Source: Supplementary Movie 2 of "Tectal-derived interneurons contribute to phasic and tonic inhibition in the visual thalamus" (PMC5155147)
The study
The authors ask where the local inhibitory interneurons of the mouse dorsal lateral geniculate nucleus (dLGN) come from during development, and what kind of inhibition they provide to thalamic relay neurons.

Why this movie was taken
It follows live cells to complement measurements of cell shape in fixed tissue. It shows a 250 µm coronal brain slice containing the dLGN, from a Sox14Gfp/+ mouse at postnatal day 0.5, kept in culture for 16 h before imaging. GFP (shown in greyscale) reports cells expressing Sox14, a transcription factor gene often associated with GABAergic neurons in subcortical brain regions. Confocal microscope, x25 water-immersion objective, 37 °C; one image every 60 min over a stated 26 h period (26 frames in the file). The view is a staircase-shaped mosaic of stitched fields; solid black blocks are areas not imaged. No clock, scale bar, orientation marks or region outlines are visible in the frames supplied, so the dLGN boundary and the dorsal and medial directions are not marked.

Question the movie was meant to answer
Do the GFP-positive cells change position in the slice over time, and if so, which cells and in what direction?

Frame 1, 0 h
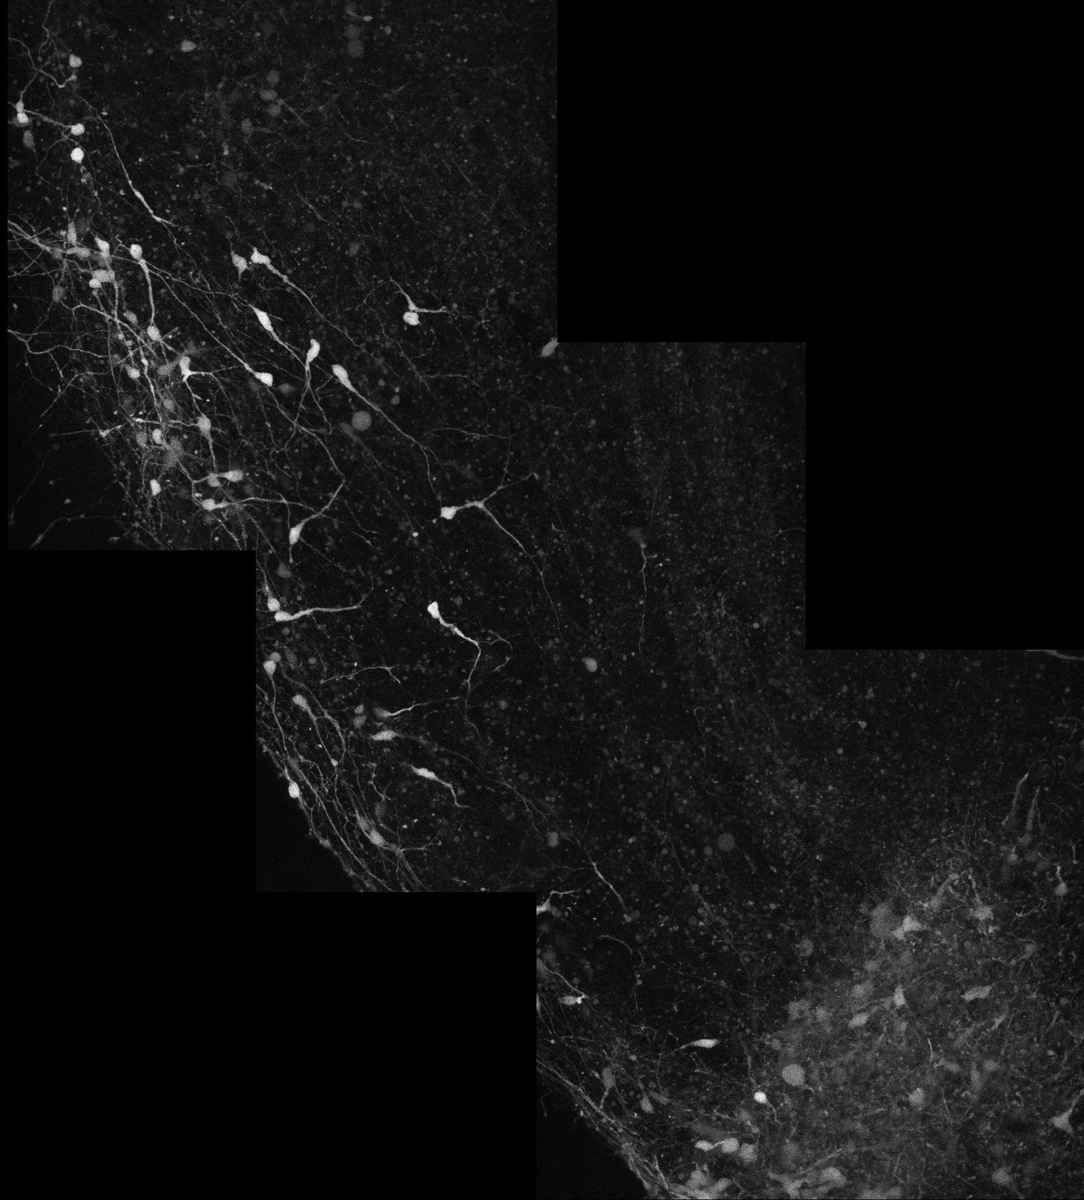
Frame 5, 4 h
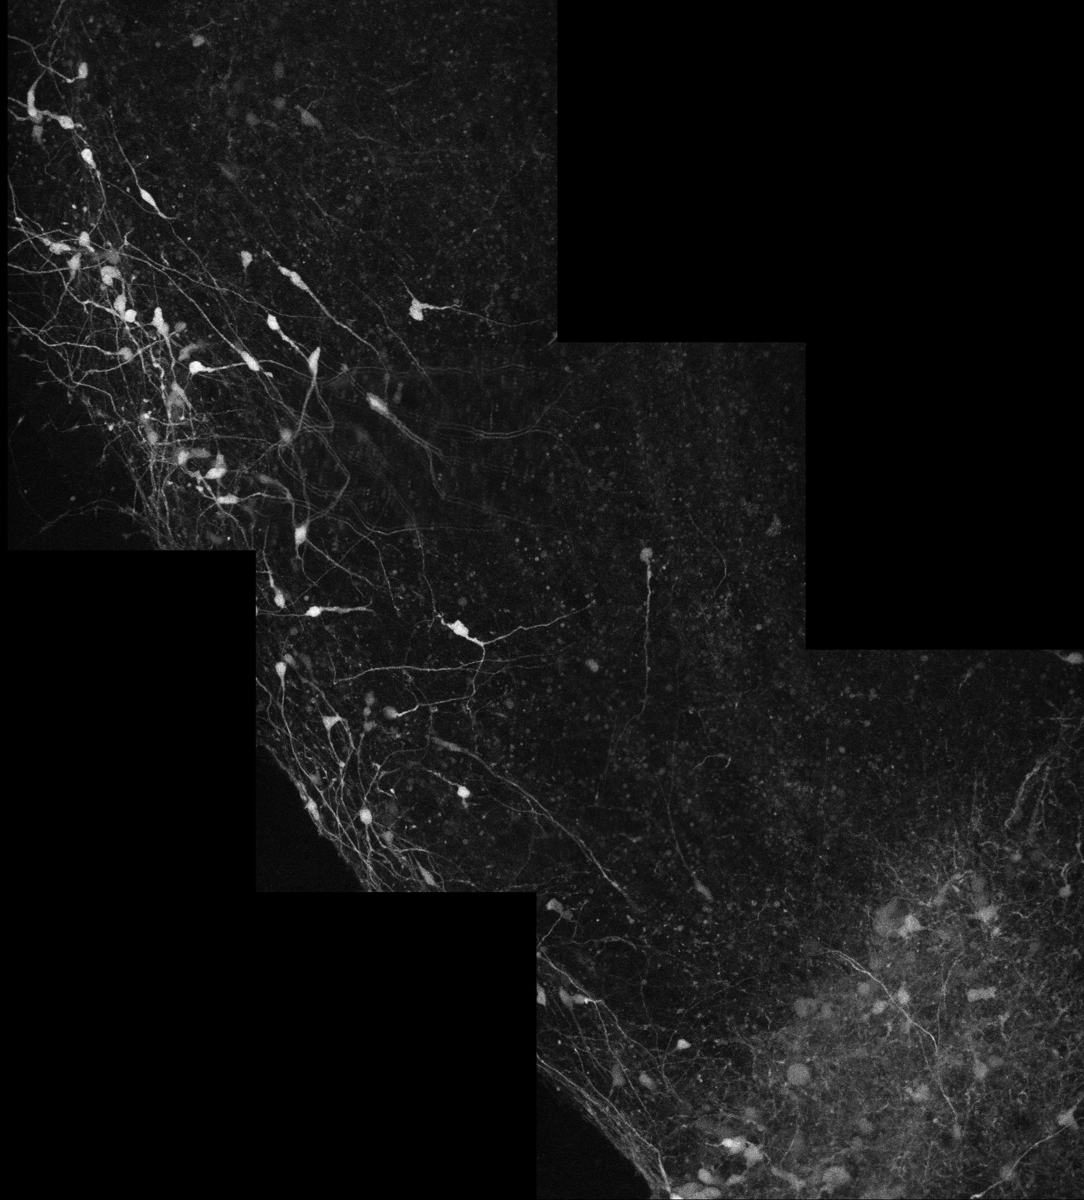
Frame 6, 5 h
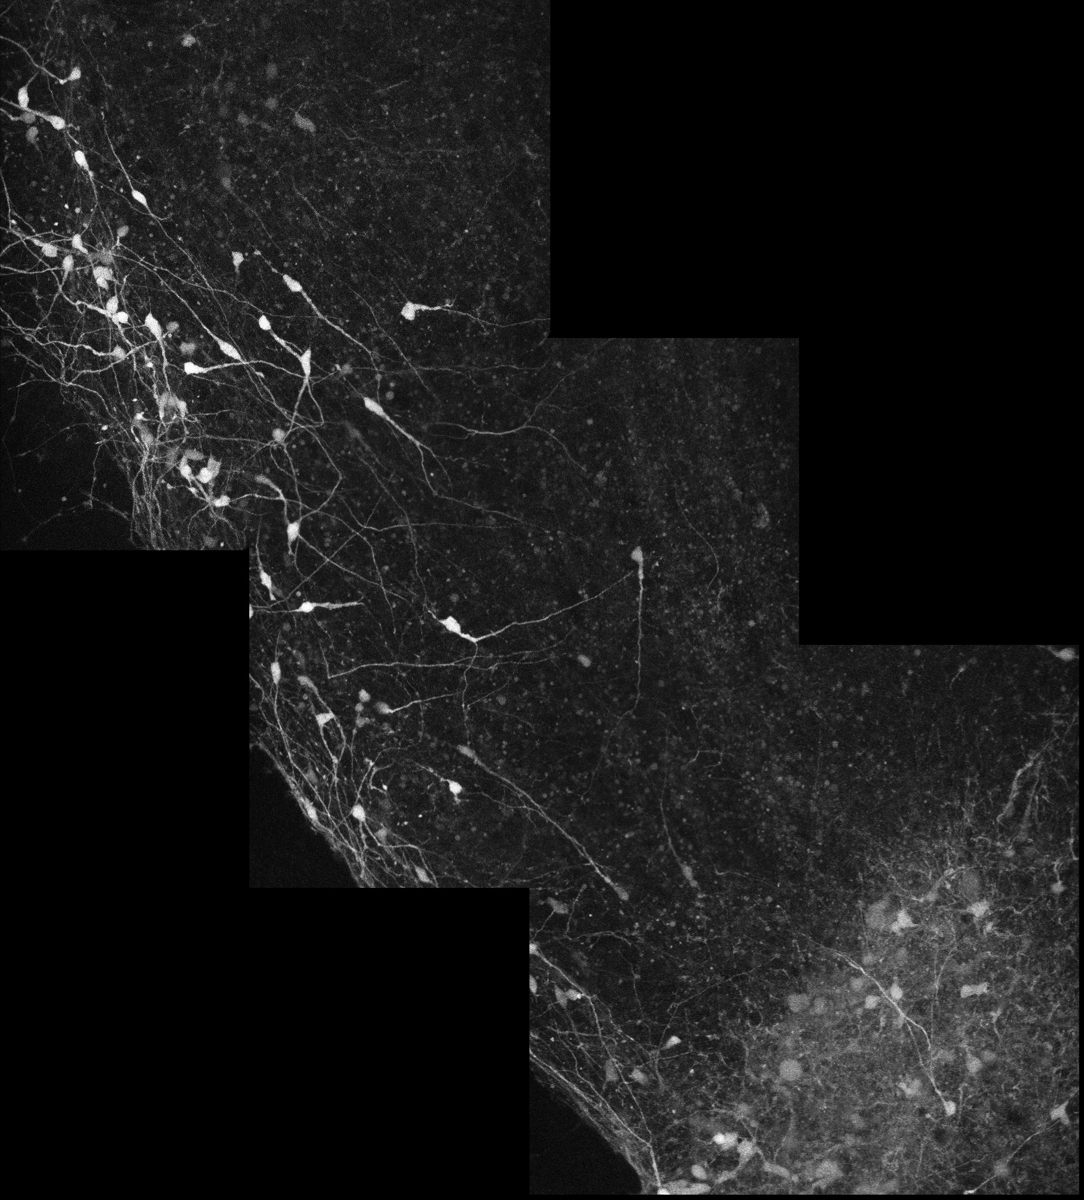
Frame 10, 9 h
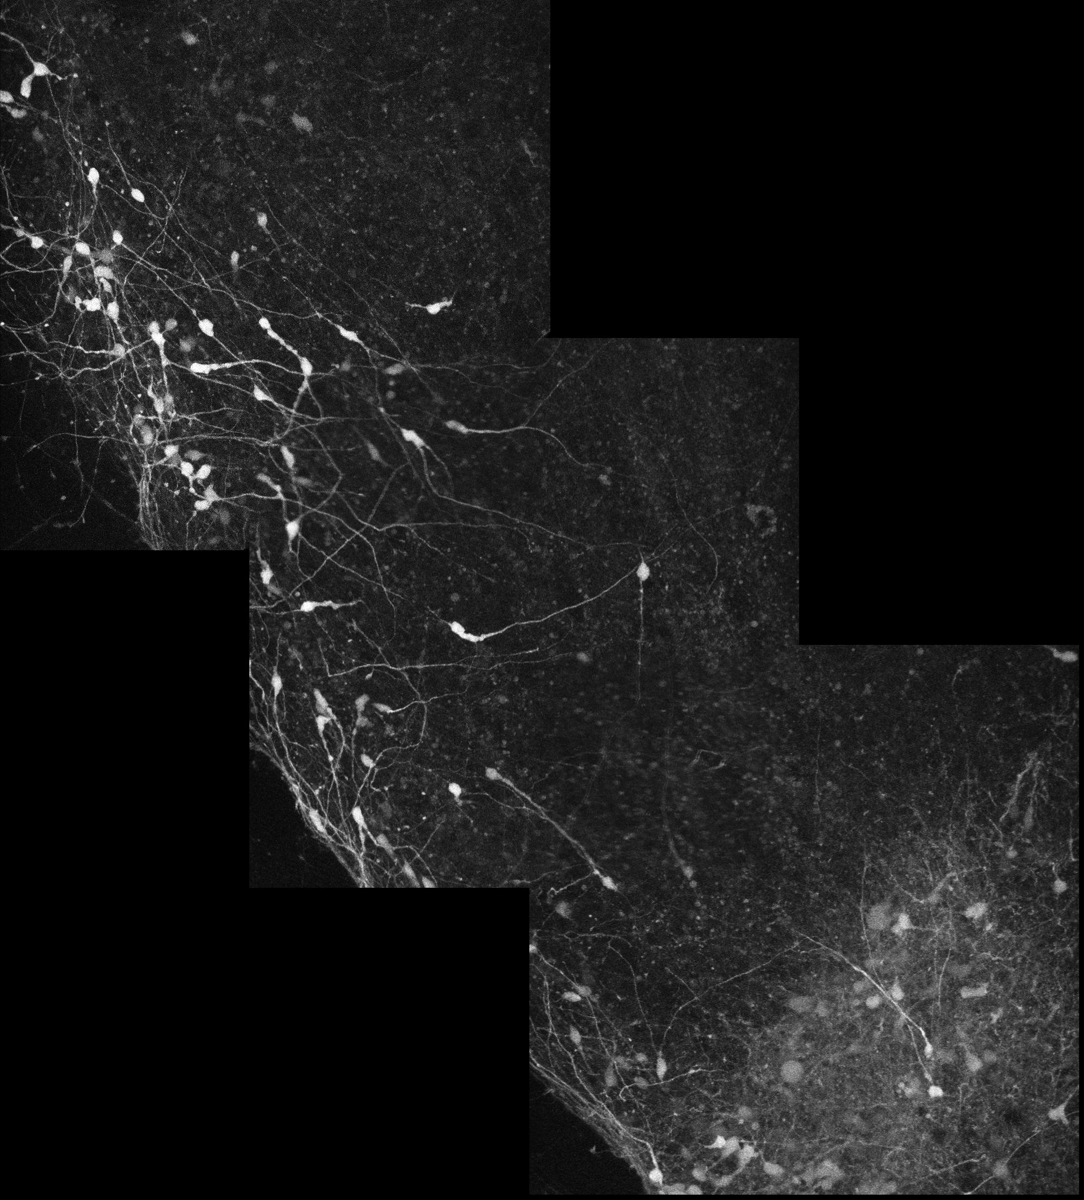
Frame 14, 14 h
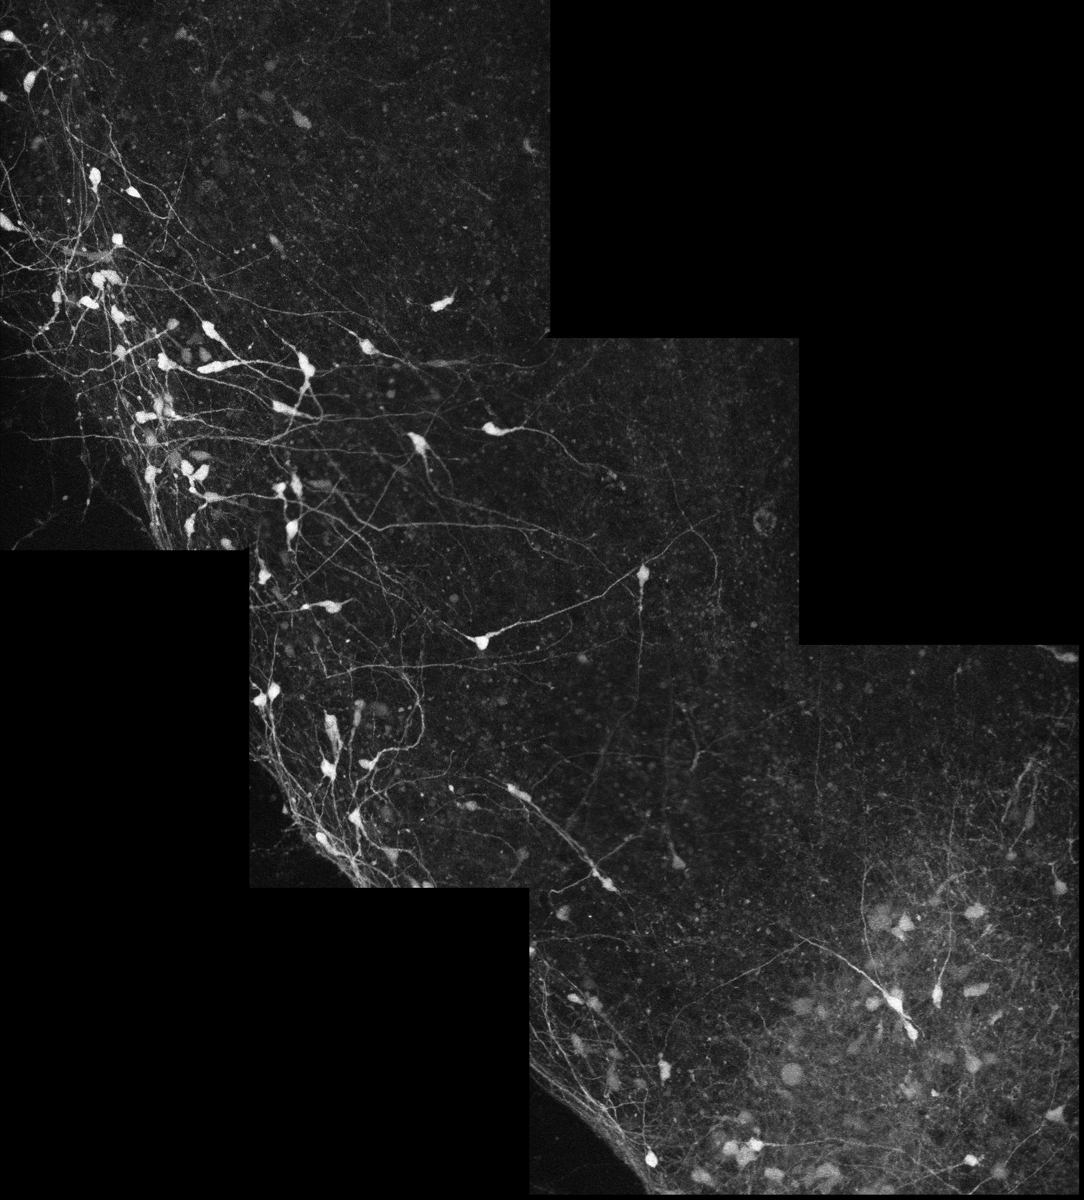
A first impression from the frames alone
The branch that reaches a stationary Sox14-GFP neuron is kept, and its rival is lost soon after. Seen: the inward branch lengthens from about 3 h and by about 5 h projects onto the deep neuron or its process. The other branch beads at 5 h and is gone by 7 h. The soma later enters the kept branch. Inference: contact with, or a cue near, a settled cell of the same class may stabilise one branch. The notes describe the choice and the overlap but do not link them. Contact is unproven in a projection, and this is one cell.

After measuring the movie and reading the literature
Losing branch fades before its rival reaches another cell
In one migrating brain cell with a forked front, the fork that is dropped is already fading before the kept fork visibly reaches a neighbouring cell, and it had itself overlapped similar cells, so the pictures do not support the idea that touching a similar cell settled the choice.

Limits first: true contact, cause, and branch survival across many cells cannot be tested in this projection. The finding is 1 cell.

In this newborn mouse slice, one Sox14-GFP neuron in the dLGN has a forked leading process. The first reader saw that the fork reaching another GFP neuron survives while the other disappears, and suggested that meeting a settled like cell stabilises a branch.

The branch choice is real in that cell. The downward branch near the fork falls from about 4 to 0.4 background units between frames 2 and 9, while the inward branch rises from 1.0 to 3.4 between frames 3 and 9; empty paths give 0.2-0.4. The soma then enters the inward branch.

The link to the second neuron is not supported. By frame 5 the downward branch has halved and the inward one has overtaken it, while the inward tip is still about 59 px (roughly 36 um) short of the other neuron; overlap is first seen at frame 6. This meets the reader's own refutation test. The inward branch does not stop there but grows past. The 'stationary' soma was still moving, about 15 um, and settles only at frame 8. And the lost branch had itself overlapped GFP cells.

Some measurements are less kind. The distal part of the losing branch did not fall between frames 3 and 4, so its early tip withdrawal is by eye; and most of the loss comes at or after frame 6. Reinforcement after contact, a cue near the target, or unseen filopodia therefore remain possible.

Two other forks were followed. In both, one branch was kept without reaching a GFP neuron soma in view: a second cell in this movie, whose upper branch reaches the control level by frame 18, and one fork in Movie 3, judged by eye. A debris-like body at the first tip and a dim body beside the second branch are noted. With 2 of 2 forks this shows only that contact with a GFP soma is not needed every time.

A stage and gain step lies between frames 5 and 6; the halving precedes it.

Fig. 4d shows both cells unmarked; the paper reports soma tracks and leading-process orientation, not branch choice. The nearest paper opened describes repeated extension and retraction of leading-process branches in cortical interneurons. What is left is the same behaviour in a few thalamic interneurons: a modest case of a known kind. That an arriving branch halted the deep soma is possible, but is one coincidence.

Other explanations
1. Contact with the GFP cell decided the choice: about 3%. FOR: the kept branch overlaps that cell from frame 6 and lasts to frame 26, and the loser's final disappearance follows. AGAINST (1 of 1 cell): decline before visible overlap, target still moving, no arrest there, losing branch also overlapped GFP cells.
2. Contact did not start but reinforced the choice, or a cue from near the target acted at a distance: about 8%. FOR: most of the loss (1.99 to 0.44) spans or follows frame 6; the branch heads to the crossing point. AGAINST: no change of trend at frame 6 and growth beyond the target. Cannot be excluded.
3. The losing branch was repelled by GFP cells it met: about 5%. FOR: its end withdraws just after nearing a GFP soma and crossing a process at frame 3. AGAINST: apposition unknown; other crossings in the movie persist; n = 1.
4. Focus or gain artefact: about 1%. AGAINST: two branches of one cell change in opposite directions before the frame 6 step, and the loser does not return.

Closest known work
Nearest opened: PMC7642122 (passages): live cortical MGE interneurons repeatedly extend and retract leading-process branches to set direction. Same behaviour; differs in brain region, age and time resolution. It cites Martini et al. 2009, 'Biased selection of leading process branches mediates chemotaxis during tangential neuronal migration' (not opened; not returned by). PMC1950908 (opened, passages): interneurons meeting radial glia turn, pause or pass, 73% passing uninterrupted in the marginal zone; the partner is glia. PMC7906600 (opened, passages): leading-process orientation of midbrain-derived thalamic interneurons in fixed brains. PMC9640189 (opened, passage search): SHH-dependent recruitment; no branch dynamics in the passage returned. PMC11440617 (abstract only): starburst dendrites exclude like somata, the opposite sign to the proposal. PMC3038431 could not be opened. Left as new: only that such branch choice is visible in 3 forked cells of the thalamic interneuron movies.

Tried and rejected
Contact as the deciding event (order of events). Focus/gain artefact. The path beyond the target was too faint for the kymograph, so that point rests on enlarged frames. The far end of the losing-branch path was contaminated by another soma and left out. My earlier statement that the second cell's upper branch was lost over frames 6-16 is corrected: measured, it holds at 0.42-0.65 to frame 16 and reaches the control level by frame 18. In Movie 3 the downward processes I first took for pruned side branches cannot be assigned to that cell with certainty; only the fork near (510,575) is used.

